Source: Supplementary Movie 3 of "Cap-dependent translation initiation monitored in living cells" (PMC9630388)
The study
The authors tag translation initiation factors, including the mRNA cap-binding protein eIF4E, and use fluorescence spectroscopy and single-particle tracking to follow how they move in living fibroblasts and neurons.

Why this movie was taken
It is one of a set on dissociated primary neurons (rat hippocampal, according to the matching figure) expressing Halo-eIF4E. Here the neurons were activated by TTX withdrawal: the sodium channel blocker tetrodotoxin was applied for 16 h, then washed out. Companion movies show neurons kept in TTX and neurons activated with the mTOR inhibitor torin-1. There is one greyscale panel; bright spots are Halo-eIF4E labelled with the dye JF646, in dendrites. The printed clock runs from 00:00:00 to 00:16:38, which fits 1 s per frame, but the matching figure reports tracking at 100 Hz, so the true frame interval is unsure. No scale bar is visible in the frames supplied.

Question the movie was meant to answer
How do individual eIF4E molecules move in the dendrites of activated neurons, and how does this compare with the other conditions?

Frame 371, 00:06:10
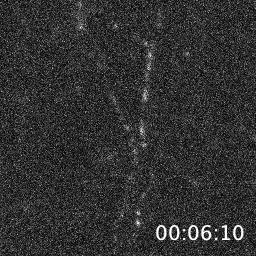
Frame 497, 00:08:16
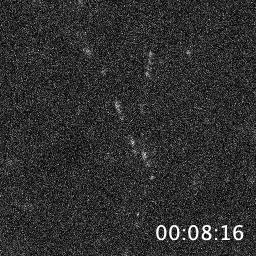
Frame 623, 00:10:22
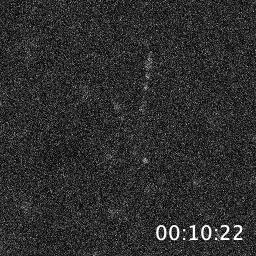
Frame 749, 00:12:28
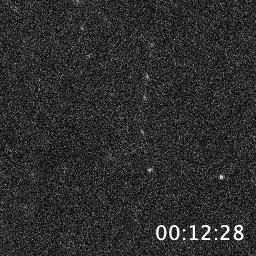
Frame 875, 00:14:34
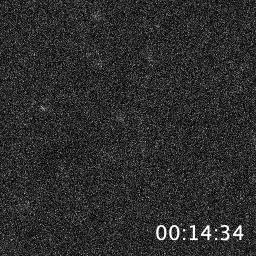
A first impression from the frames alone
EIF4E appears repeatedly in a lateral pocket next to a held spot: a possible spine with a holding site at its base. Seen: at 00:09:00 a second compact spot lies beside the shaft, level with the upper held spot and clearly displaced sideways from the dendrite line. Signal bulges to the same side at 00:10:28, and a separate lateral spot is back in nearly the same place at 00:11:24. Earlier notes describe the held spot but not this side position. Established: dendritic ribosomes are often found near the bases of spines. Inference: the held spot may mark the base of a short protrusion that eIF4E sometimes enters. Blinking label on the glass beside the shaft is the main alternative. No membrane marker is present.

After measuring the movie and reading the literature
Flicker beside a dendrite is probably stray label
A spot of labelled eIF4E really does reappear about 0.7 µm to one side of one dendrite, but only in one short stretch of the movie, at about one place and with no detectable link to the dendrite, so stray flickering label explains it better than a spine.

Whether a spine lies here cannot be tested directly: there is no membrane or synapse marker, and half of the frames were unavailable. What follows concerns one site on one dendrite.

The first reader saw eIF4E appear beside a held spot and suggested a spine with a holding site at its base. The signal is real. Compact spots recur 7-8 px right of the shaft in six kept frames between 541 and 685, with a weaker bulge at 629. The left side shows no such cluster.

The spine reading fares poorly. A spine open to the shaft should receive molecules whenever the shaft has them. The side position was above cutoff in 11 of 82 kept frames in 536-700, but in 0 of 268 before and 0 of 150 after, although the shaft was about as bright or brighter in frames 1-400. In Movie 5, five of five spines sampled carried signal in every fifth of the recording.

The apparent link to the shaft is weak. Signal between shaft and spot rises when the spot is on, but adding real background spots to off-frames gives the same rise: 22.3 observed, 20.4±5.2 expected. This test would miss a quick crossing. The held spot does not dim, so no visible molecule was seen to hop across.

Chance can supply such a site. The strip 6-10 px from all processes holds 2 recurrent sites, including this one, where the far background rate predicts 1.6, or 0.8 counting only short-lived sites. Its position scatter is within that of nine other compact sites. I infer flickering label outside the dendrite (about 62%).

Some measurements go the other way. Frame 541 shows an arc towards the shaft, and frames 603 and 629 look joined by eye. The x position varies more than fit error. Short-lived sites are somewhat denser beside processes, on only two sites. A single molecule visiting a thin protrusion stays possible (about 15%).

The paper already covers the firmer part. Fig. 5c appears to show this dendrite, and its inset maps to the held spot as slow diffusion, with nothing drawn at the side position. Fig. 5f and Movie 5 report slow eIF4E near visible spines elsewhere. Fig. 6 and the supplements add nothing on this site. The nearest other paper opened, PMC10914971, reports BDNF mRNA pausing at spine bases.

What is left is one brief flicker of unproven cause and low interest. Full-rate raw frames and a membrane fill would settle it.

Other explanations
1. One eIF4E molecule visiting a thin or short-lived protrusion for about 1.5 s (if 100 Hz), then bleaching or leaving: about 15%. For: closeness to the shaft; frame 541 arc; frames 603 and 629 joined by eye. Against: no protrusion in the mean image of other epochs; no excess bridge. A rarely entered spine is not excluded.

2. Stable spine with a holding site at its base (first reader): about 8%. For: level with the held spot. Against: 0 of 418 kept frames outside 536-700 above cutoff; 5 of 5 spines sampled in Movie 5 have signal in every fifth (s1 green 21-52 against shaft 22-57). Different neuron and labelling density limit that comparison.

3. Molecule in another cell's process or medium, passing through focus: about 12%. For: spot widths 1.3-2.3 px, some above the background quartiles 1.23-1.84. Against: returns to nearly one place.

4. Noise, drift or compression: about 3%. Against: 6 clustered detections at 4.8-9.2 SD, held shaft position unchanged.

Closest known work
PMC9630388 (source, opened): same eIF4E label; slow molecules near spines seen with a dense label. Differs because this site has no visible spine and appears only briefly.

PMC10914971 (opened by keyword): nearest other paper. BDNF mRNA becomes stationary at spine bases within 15 min of chemical LTP and later accumulates in spines. Same idea of holding at a spine base; differs in molecule, timescale and visible spines.

PMC3191184 (abstract opening only, not opened): FXR1P with ribosomes and mRNA at a subset of spines. PMC4764586 (abstract opening only, not opened): translation hot-spots by tracking mRNAs and ribosomes.

Left as new: only this one flickering site, of unproven cause.

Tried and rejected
1. A thin process running from the side spot through (166,60) to (188,53): path signal 4.58 against 2.1-3.9 for shifted paths in frames 536-700, which favours a process, but no other epoch shows it and the detections are isolated points.
2. Exchange with the held spot: it does not dim.
3. Raw bridge increase (20.8 on, 8.5 off): explained by blur from the two spots.
4. Flank clustering in Movies 2 and 4: contaminated by shaft edge, background and crossing processes. A first Movie 3 version used too wide a mask and missed the target; it was redone with a centreline mask that finds it.

